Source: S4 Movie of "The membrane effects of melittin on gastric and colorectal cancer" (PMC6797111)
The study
The authors add melittin, a bee-venom peptide, to human gastric (AGS) and colorectal (COLO205, HCT-15) cancer cell lines and use several kinds of microscopy to examine what happens to the cells over the first minutes, a period that earlier studies with longer exposures did not cover.

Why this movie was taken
It is the AGS part of a set of live confocal movies, one per cell line, made to look directly at the cell membrane. AGS cells were grown overnight on poly-D-lysine coated glass and stained for 30 minutes with the membrane dye DiI (red, the only channel). They were imaged by confocal laser scanning microscopy before and after the addition of 20 µg/mL melittin in PBS, over a time course of about 15 minutes. The movie is a single field with no clock or scale bar; the frame interval, the pixel size and the frame at which melittin is added are not stated, and it is unsure whether the first frames are before the addition.

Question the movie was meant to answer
Do the membrane and shape of AGS cells change after melittin is added, and if so how, how soon and in which cells?

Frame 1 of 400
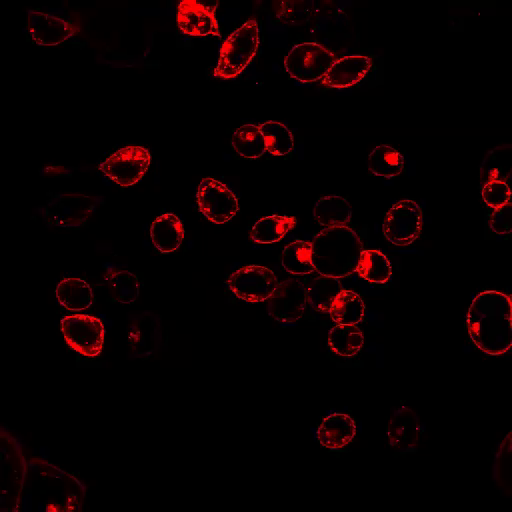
These AGS gastric cancer cells are each bounded by a plasma membrane that normally keeps ions and water in balance and, tethered to the cortical actin beneath it, sets cell shape. DiI sits in the lipid bilayer, so the continuous thin rims trace the cell surface in optical section. Most cells also hold DiI in puncta under the surface or in one dense cluster to one side of a dark interior; these are probably endosomes and other internal membranes that took up dye during the 30-minute staining, with the cluster perhaps beside the nucleus.

The experiment tests how this barrier withstands melittin, a cationic amphipathic peptide known from other work to insert into bilayers and open pores. Leakage could let water in, swelling the cell or lifting membrane off the cortex as blebs.

For now the outlines are mostly intact. Some cells are spindle- or teardrop-shaped with tapered ends, suggesting adhesion to the glass, while many are round, alone or in clusters. One large, smooth sphere in the central cluster lacks internal dye and could be a swollen cell or a bleb. Rounding may reflect loose attachment or division, or early melittin action, so this frame cannot be assumed to be an untreated baseline. Fainter cells may lie partly out of focus or carry less dye.

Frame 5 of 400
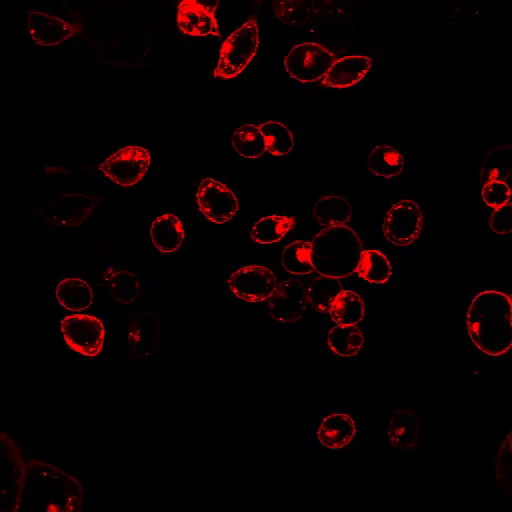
The AGS membranes hold steady over these few frames: the DiI rims stay continuous, the spindle and teardrop cells keep their tapered ends, and no cell visibly swells, blebs or collapses. The large smooth sphere in the central cluster keeps its diameter and its contacts with its neighbours. It is therefore not inflating measurably now, though that does not settle whether it is a bleb or a cell that swelled earlier.

The one difference is inside cells. In the last of these frames, internal dye looks brighter in the two lowest round cells, while the rim of the fainter one blurs. Because this appears abruptly and the outlines barely move, a small focus shift bringing other internal membranes into the section is more likely than sudden uptake of dye.

This stability fits either untreated cells or melittin that has not yet visibly disturbed the membrane. Without a frame interval, it cannot tell the two apart.

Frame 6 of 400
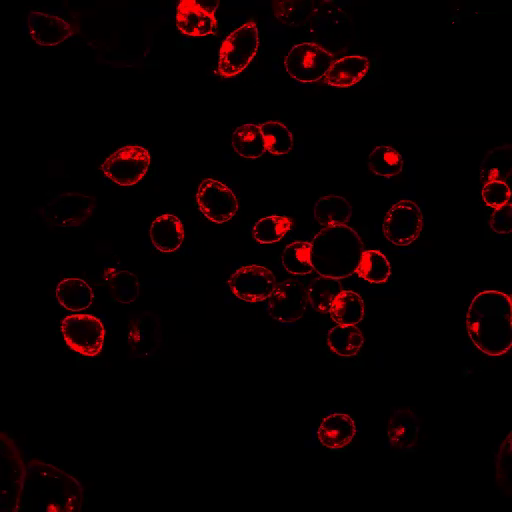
The AGS cells are all jolted at once, and this single step is the best candidate for the moment melittin is added. In the authors' companion movies of all three cell lines a similar one-off disturbance comes in frames 4 to 14, and in COLO205 it displaces or removes several cells; adding liquid would do this. No addition is marked here, so this remains an inference.

The membranes themselves stay continuous. Several tapered ends shorten together: the spindle cells near the top lose part of their tips, the teardrop cell on the left is a little blunter, and a faint flat patch of membrane beside it disappears. At the same moment, the internal dye cluster in the round cell of the upper pair enlarges, and a new spot appears inside its lemon-shaped partner. A section slightly further from the glass explains both, because thin adhesive extensions probably lie low while organelles sit higher.

Retraction of those extensions would not readily explain the new internal spots. The large sphere is at most marginally wider, too little to call swelling, and no bleb or rupture is visible.

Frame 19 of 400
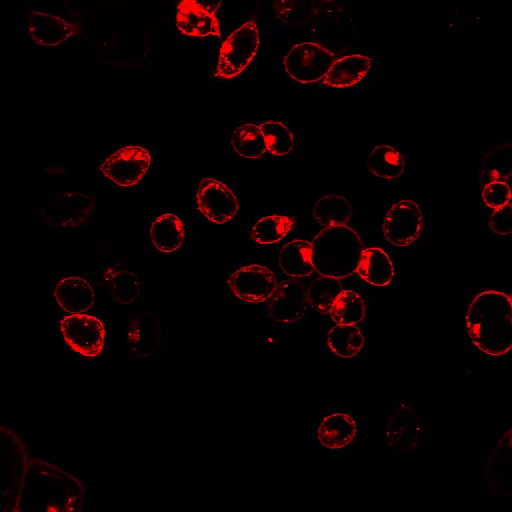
Some AGS cells begin to swell, each on its own. The two cells flanking the large sphere push their outer sides outward within a few frames in the second half of the interval, by roughly a tenth to a sixth of their radius, while the sphere between them does not grow. The upper round cell at the lower left starts to widen at the end. Water following ions through early melittin pores would enlarge cells in this way, and the rim of the left flanking cell dims as it widens, as expected if the same dye is spread over a larger surface.

A slower recovery of focus runs alongside. The spindle cells near the top regain their tapered ends, the faint flat membrane patch beside the left teardrop cell returns, and the dye cluster in the round cell of the upper pair shrinks. This weakens the idea that adhesive extensions had retracted.

The returning section alone would not widen the flanking cells in a few abrupt frames and leave the sphere, the round cell of the upper pair and the small round cell to the left unchanged. A local change in cell height remains possible. No cell blebs, ruptures or loses its rim.

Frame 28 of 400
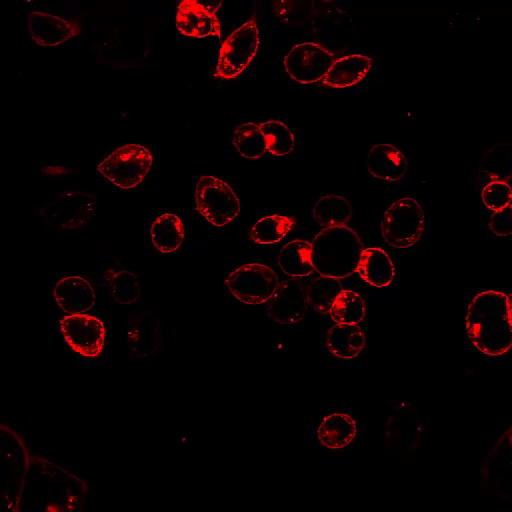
A wave of swelling now passes through many AGS cells, one after another rather than together. The oval cell right of the central cluster widens by about 8% in some three frames; the left teardrop, the pointed cell at the cluster's lower left and the oval cell above it follow a few frames later, and the round cell above the right-hand oval broadens more gradually. Their DiI rims lose about a fifth of their brightness or more as they widen, and internal dye thins.

The large sphere, the bottom round cell, the small round cell to the left and the round cell of the upper pair keep their size within a few per cent. A section moving toward the glass should affect all cells in the same frames, so it does not explain these staggered steps, although focus recovery probably adds to the brightening of the membrane patch beside the teardrop. Water entry after melittin opens pores, diluting dye over a larger surface, fits better. The tapered ends persist, probably because adhesion pins them while the cell body expands; cells settling on the glass would look similar.

In the lowest cell of the cluster, internal membrane now outlines a clear ring, probably a vacuole. No bleb or rupture is visible.

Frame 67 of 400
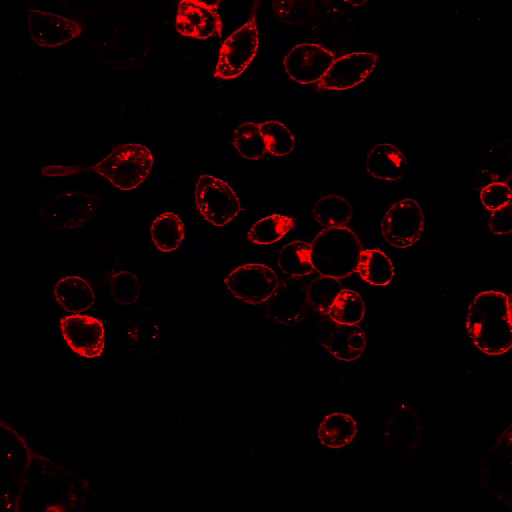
Most AGS cells that widened earlier now hold their new size, while swelling continues in a few. The pointed cell at the cluster's lower left completes its step early in the interval, the lowest cluster cell goes on widening, and the left teardrop broadens further while its rim dims. Water entry that stops at a new balance would give such plateaus.

The teardrop proves to have a long process: a thin neck progressively joins it to what earlier notes called a separate flat membrane patch, which is its far end. That end changes from a solid streak to a wider, hollow outline. Returning focus may have exposed it, but outlines of unresponsive cells are already steady, so the process may also be filling with fluid; in the authors' bright-field movie of AGS cells, process ends balloon after melittin.

The lemon-shaped cell of the upper pair lengthens and broadens later in the interval while its internal haze clears and its rim dims. Its round partner, touching it, hardly changes, so a shared focus shift is unlikely; its sharp ends suggest that adhesion still pins it. At the lowest cell of the cluster, a fainter curved membrane emerges along the left side and could be an early bleb or a deeper part of that cell.

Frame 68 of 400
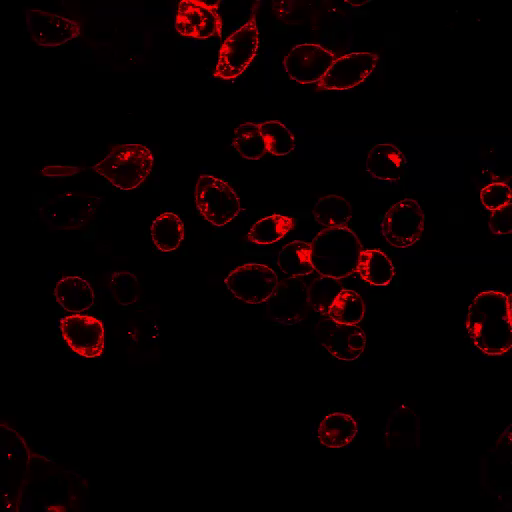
The AGS cells do not visibly change over this single step. Their DiI rims stay continuous, the tapered cells keep their tips, and the large sphere and its neighbours hold their size. The cells that widened earlier keep their new outlines, so they are neither shrinking back nor rupturing.

Only the faintest membranes look weaker, including the neck of the left teardrop's process and the dim cells lying partly out of the section. They weaken together in one frame while bright rims hold, which points to the recording refreshing its faint detail rather than to dye loss or a severed process. The slightly rough left edge of the left cell in the small upper-central pair is likewise too small and brief to call blebbing.

The faint curved membrane beside the lowest cluster cell has not grown. One frame is too short to exclude a slow bleb, but nothing here strengthens that reading.

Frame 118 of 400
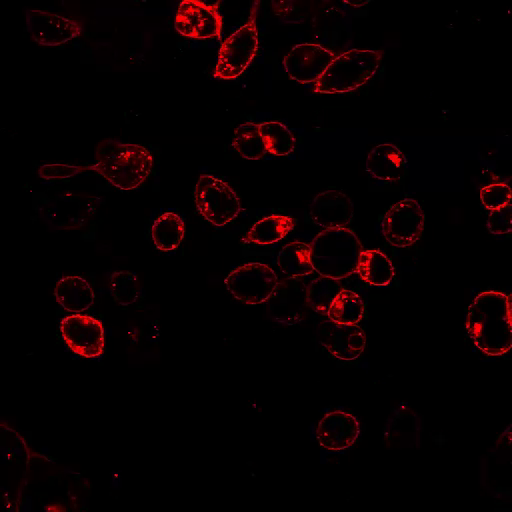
The left teardrop cell now inflates a bleb from its upper left shoulder. It begins as a faint blurred cap, spreads outward, and by the later part of the interval is a hollow, dim-rimmed dome free of dye puncta. This is what membrane lifting off a weakened cortex would look like as cytosol fills it under pressure, and melittin pores that admit ions and water are a plausible trigger. Its process also becomes a wider, hollow paddle.

Two round cells swell at different times. The lowest isolated cell widens by about 12% within some ten frames early on; the cell above the large sphere starts later and widens by nearly a fifth. In both, the rim dims and internal dye clears as the outline expands. The lemon-shaped cell also enlarges and dims but keeps its points. The large sphere, the lemon's round partner and the small round cell to the left do not widen, so a shared change of section does not explain these events; separate thresholds for water entry fit better.

The curved membrane beside the lowest cluster cell has not clearly grown. The response is clear but confined to certain cells, and no rim ruptures.

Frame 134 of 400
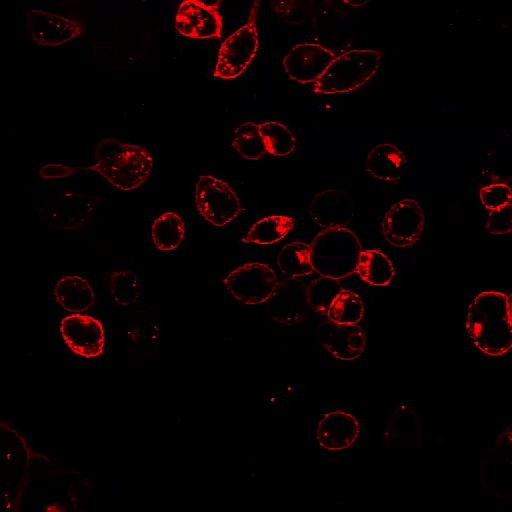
The left teardrop cell is remodelling its surface locally while its neighbours hold still. The hollow part of its process shortens steadily from the cell-body side until only a small oval remains at the far end, joined to the body by a longer, fainter neck. The tip barely moves, so this is probably narrowing of the tube rather than retraction. Loss of cortical support or a rise in membrane tension could let the tube constrict and its contents collect at the end. Local lifting of the neck out of the section could look similar.

The shoulder bleb persists and edges slightly further out, without bursting or detaching, so it is still filling slowly.

The round cell above the large sphere goes on widening by a few per cent as its rim fades. The sphere touching it keeps its diameter, so gradual swelling of this one cell is more likely than a shift in section. The tapered cells and the other rims stay unchanged, and the response still looks confined to individual cells.

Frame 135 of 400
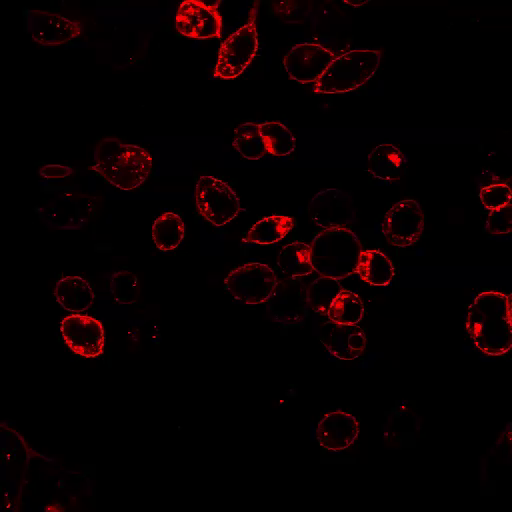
The AGS cells do not change measurably in this one step, although the left teardrop cell no longer shows a membrane link to the far end of its process. A short pointed stub remains on the body, and the far end is a closed, hollow oval that keeps its size and place. A thinning membrane tube can pinch off in this way, sealing its tip into a vesicle. But the other faint membranes dim in this same frame, as they did in one step earlier, because the recording refreshes its faint detail, so the neck may have faded over preceding frames. Neither the oval nor the stub recoils, and scission is unproven.

The shoulder bleb stays rounded and attached, its rim now easier to see. The round cell above the large sphere looks dimmer and patchier, which belongs to the same refresh and cannot be read as a sudden step in its swelling. The sphere, the tapered cells and the other rims hold.

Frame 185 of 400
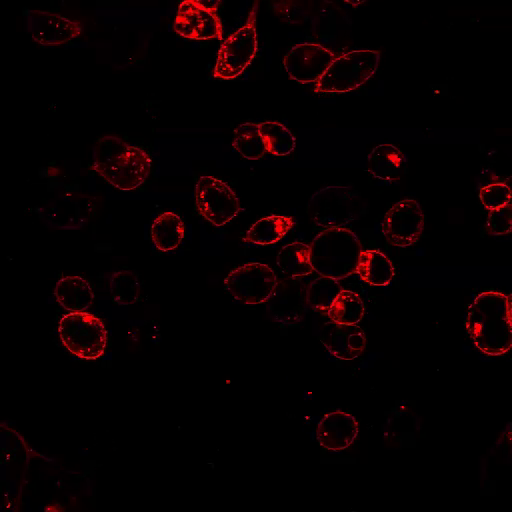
The brightly labelled round cell at the lower left swells. After staying the same size until now, it widens by about a tenth in both directions within some 25 frames, until its rim presses against its neighbour. As it broadens, its thick rim thins and loses about a fifth of its brightness, separate puncta resolve, and the dark interior expands. The adjoining round cell and the large sphere barely change during these frames, so water entry into this one cell, probably through melittin pores, is more likely than a focus shift.

In the left teardrop cell, the shoulder bleb enlarges further as a hollow dome. The isolated end of its process meanwhile shrinks from a hollow oval to a small filled patch; collapse of the emptied tip is plausible because other outlines are steady, although a tip tilting out of the section would look the same.

The cell above the large sphere broadens slightly more, stays very faint, and shows a dim rounded lobe on its right side late in the interval, a possible bleb. No rim breaks.

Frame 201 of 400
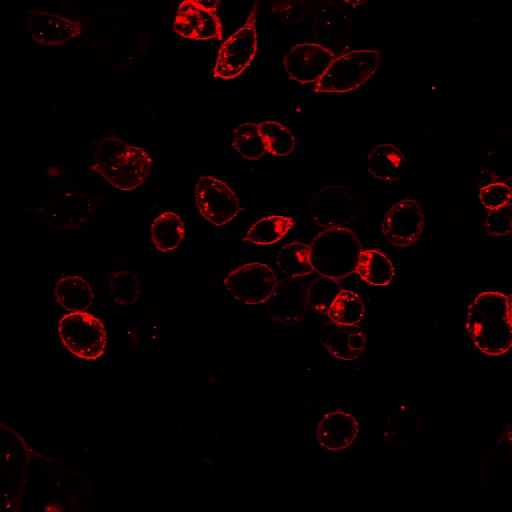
The AGS membranes hold steady over this interval, and the cells that swelled have reached a plateau. The brightly labelled round cell at the lower left keeps its new width and its contact with its neighbour. A cell that has taken up water would stop enlarging once osmotic balance is regained, whether pores reseal or solute gradients run down; the movie does not show which.

The left teardrop cell's shoulder bleb stays smooth and attached, but is marginally lower than before, so its expansion has ended. In other cells, blebs stall and retract as cortical actin reassembles beneath them [PMC4632591]. The large sphere, the faint cell above it and the ring-like vacuole in the lowest cluster cell are also unchanged.

Small DiI-positive particles drift between the cells, probably dye aggregates or membrane fragments. None is seen leaving a cell, so they are not evidence of shedding. No rim breaks, and no further cell starts to respond.

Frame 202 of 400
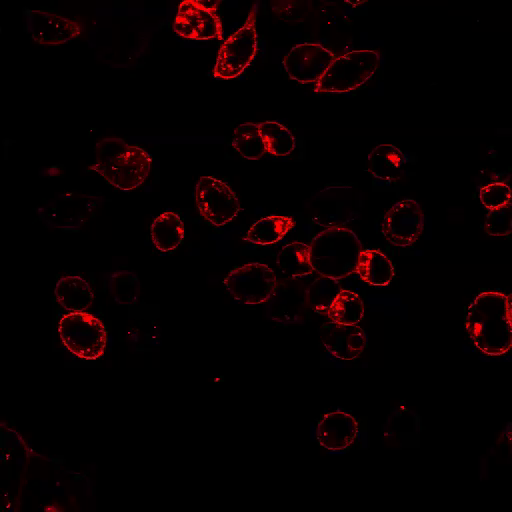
The AGS cells do not visibly respond over this single step. The large sphere, its two flanking neighbours and the tapered cells keep their size, contacts and internal dye clusters, and the left teardrop cell's shoulder bulge stays attached at the same height, so there is neither swelling nor fresh blebbing.

Only the weakest membranes fade: the rim of the faint cell above the sphere becomes patchier, and the bulge and the dim cells at the lower left and within the cluster lose a little signal. They dim together while strongly labelled rims hold, as happened once before, so this is better read as a drop in image quality than as melittin stripping dye or opening a gap in that one rim.

The free DiI-positive particles change from one frame to the next, two vanishing while another brightens, as expected of debris drifting through a thin section rather than material shed by cells.

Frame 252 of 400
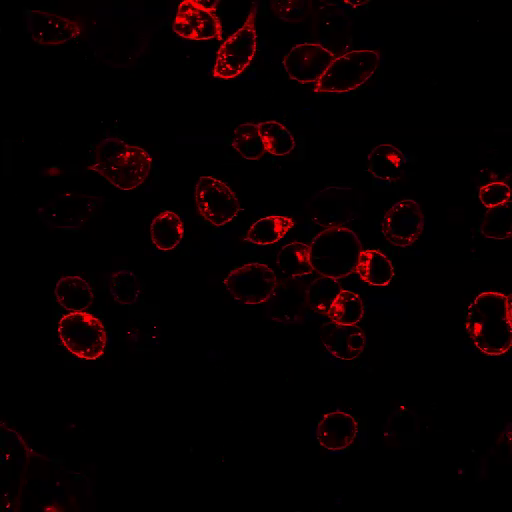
Another AGS cell now responds: the lower cell of the right-edge pair gradually expands outward and downward by several per cent, its rim smooths and weakens, and its interior clears. The cell it touches, the large sphere and the tapered cells do not widen, so this late, separate step again looks like swelling of one cell, as water entry through melittin pores would produce; only part of the cell lies in the field, so movement is not excluded.

The left teardrop cell's shoulder bleb keeps a continuous rim but sits slightly lower, consistent with slow deflation or retraction after its earlier growth.

The vacuole in the lowest cluster cell and the internal dye clusters of the sphere's flanking cells persist. The dim cell beside the lower-left pair gains a rounder, more continuous rim and a faint cell near the top becomes outlined; such weakly labelled cells change with signal quality and are poor evidence. No rim ruptures and no new bleb appears.

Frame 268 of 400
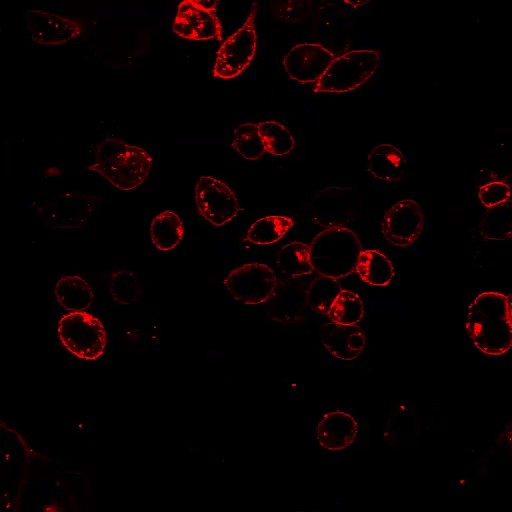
The AGS cells hold their shape through this interval, and none starts a new swelling step or bleb. The large sphere, its flanking neighbours, the pointed cells and the vacuole in the lowest cluster cell keep their outlines, and internal dye clusters stay in place. The lower cell of the right-edge pair keeps its enlarged outline while its rim goes on dimming. The left teardrop cell's shoulder bleb is at most slightly lower, so it has stopped expanding without being fully drawn back in.

What moves lies outside the cells. More DiI-positive specks come and go in the medium, including one below the cluster. Another appears briefly against the oval cell at the cluster's left, and one sits just under the bright pointed cell late on. Shed membrane vesicles could look like this, but neither neighbouring rim buds or thins, so drifting dye aggregates or debris remain more likely.

The dim cell beside the lower-left pair loses some of the rim it had gained, which fits a slight change in section or signal rather than lysis.

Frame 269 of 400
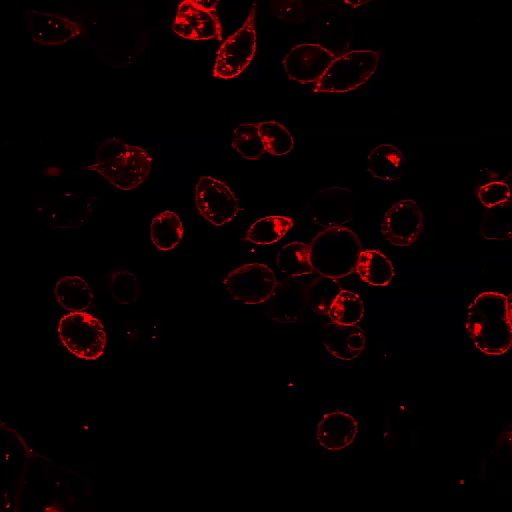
The AGS cells show no membrane response over this single step. The large sphere, its flanking neighbours, the tapered cells and the vacuole in the lowest cluster cell keep their outlines, and the left teardrop cell's shoulder bulge stays attached at the same height.

The speck under the bright pointed cell now lies slightly further from it and is brighter, while the cell's rim is unbroken and shows no bud or scar. The specks below the cluster and at the lower left also shift by about their own width or more, in differing directions, whereas others stay put. Such unequal motion suggests free particles diffusing or drifting in the medium and others stuck to the glass or to cells, which favours dye aggregates or debris over vesicles shed here, though their origin is not visible.

The faintest rims dim together again, as in earlier single steps, so this is an image-quality drop rather than lysis.

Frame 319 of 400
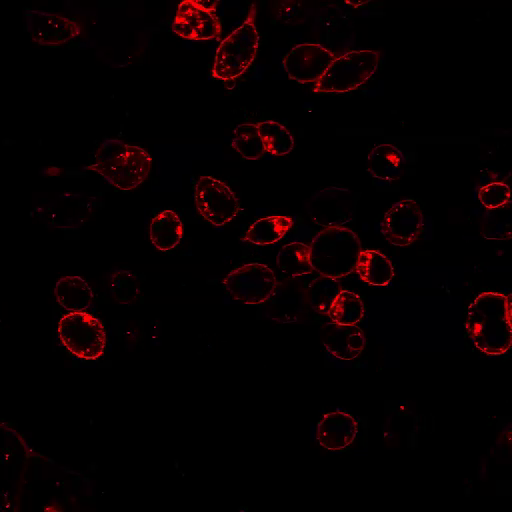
The bright spindle cell near the top starts to bleb. A small bump lifts directly from its blunt lower end, where the rim was bare before, and rounds into a hollow membrane sphere by the end of the interval. A bleb forms like this when membrane detaches from the actin cortex and internal pressure inflates it, and melittin pores that admit ions and water, or disturb the cortex, could provoke it. Growth from the rim makes a free vesicle settling on the cell unlikely.

A faint filled patch appeared earlier, slightly to one side and off the cell, and faded before the bump rose. It may be the cap of the same bleb above or below the section, or a separate structure.

The same cell's flank bows outward beneath a more distinct, narrow neck while its rim dims, as in the cells that swelled earlier, so this cell is probably taking up water too. The large sphere and most other cells do not change, and the left teardrop's shoulder bleb is slightly lower and dimmer as it slowly recedes.

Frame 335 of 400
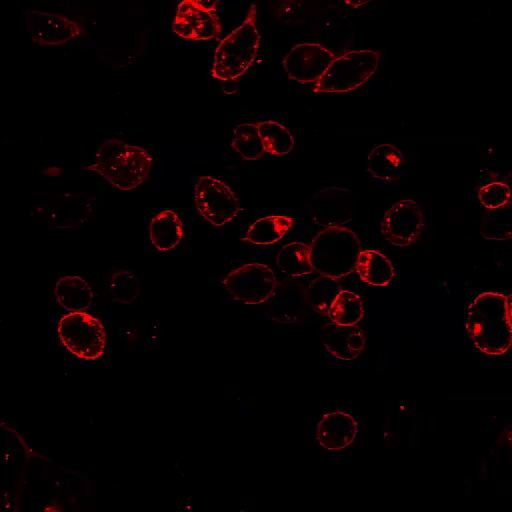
The bright spindle cell near the top is inflating a bleb. The hollow membrane sphere at its blunt lower end enlarges progressively, to about 1.4 to 1.6 times its former diameter, while staying against the cell. If it is spherical, that means a three- to fourfold gain in volume.

Such expansion fits membrane detached from the actin cortex being filled by cytosol under pressure, with pore-driven ion and water entry a plausible melittin effect. Its rim is dimmer than the parent cell's and its interior lacks dye puncta, as expected if membrane and fluid enter but organelles do not. Neighbouring outlines and dye clusters hold steady, so a focus shift does not explain the growth. No open neck is resolved, but the sphere arose from the rim itself.

The parent cell's flank bows out only marginally more as its rim continues to dim. The large sphere, the left teardrop's smaller, static bleb and the other rims do not change, so new activity remains local. A speck beside the spindle's flank is probably drifting debris.

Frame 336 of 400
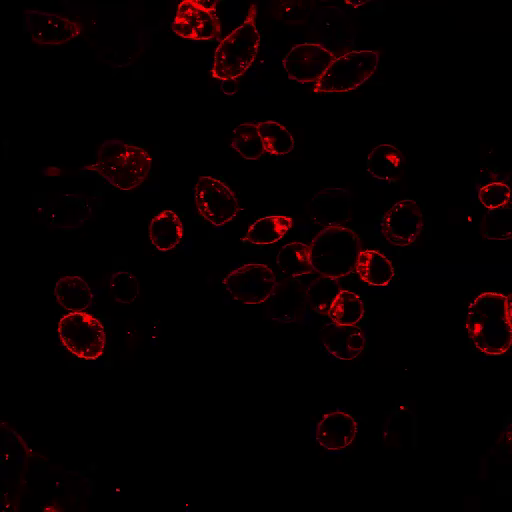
The AGS cells show no further membrane response over this single step. The probable bleb at the blunt lower end of the spindle cell keeps its diameter, its closed rim and its contact with the cell. It neither bursts, detaches nor is drawn back in, but one frame is too short to tell whether it has stopped filling. The large sphere, its flanking neighbours, the vacuole in the lowest cluster cell and the left teardrop's shoulder bulge also hold their outlines.

The bright speck beside the spindle's flank is gone, leaving at most a weak dot nearby, while the adjacent rim stays unbroken. New specks appear in open medium, one left of the right-edge pair and another near the bottom, far from any budding membrane. This supports drifting debris or dye aggregates rather than shedding, though their origin is not visible. Some of the faintest rims look patchier while strongly labelled ones hold, again more like signal fluctuation than lysis.

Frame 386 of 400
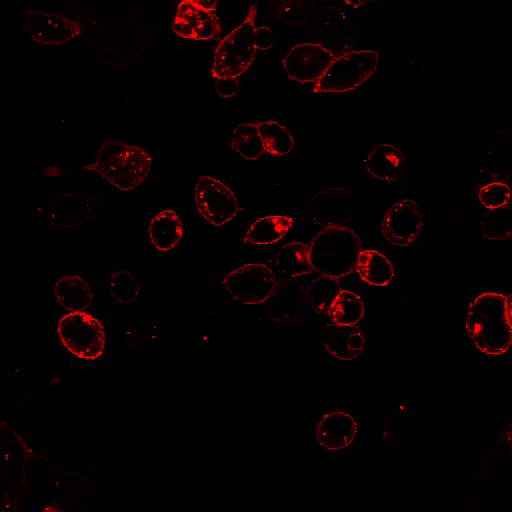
The spindle cell near the top blebs at two sites, and the first bleb passes its peak. The sphere at its blunt lower end goes on filling to about 1.6 times its diameter near the middle of the interval, then begins to shrink, ending about a fifth below that peak. Meanwhile the flank just below the neck bows out, a small bump rises there, and it grows steadily into a second hollow sphere of similar size.

Both spheres arise from the cell's own rim, are dim and hold no dye puncta, so they are blebs rather than settling vesicles: membrane lifts from a weakened actin cortex as cytosol pushes in, with melittin pores a plausible cause. The first shrinks only after the second has opened, as if pressure or volume had been relieved, though that link is a guess; cortical actin reassembling in the older bleb would also draw it in. The parent's rim keeps dimming early in the interval and its outline then becomes slightly smaller.

Neighbouring outlines, including the large sphere and the left teardrop's static bleb, hold steady, which argues against a focus shift. No rim ruptures.

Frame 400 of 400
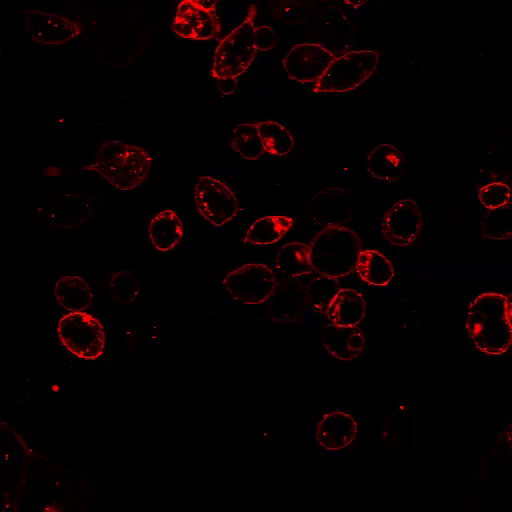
The spindle cell near the top still carries both blebs, and they continue in opposite directions. The one on its flank widens by roughly a tenth, while the one at its blunt lower end, already past its peak, shrinks by about as much or slightly more. Opposite changes on one cell argue against a focus shift. If cytosol is shared, pressure may be filling the newer bleb as the older one loses volume or is drawn in by reassembling cortical actin; which of these acts is a guess.

The brightly labelled cell low in the central cluster now swells. It rounds and widens by nearly a tenth, its rim dims, its dark interior expands and internal membranes thin into a band on one side. The cells around it do not change, so this is the latest single cell to respond. The large sphere and most neighbours hold still, and the loose specks drift in the medium.

By the movie's end, many cells have swollen at different times and a few have blebbed, without visible rupture. Melittin is the likely cause, but this is unproven without a marked addition or an untreated control.

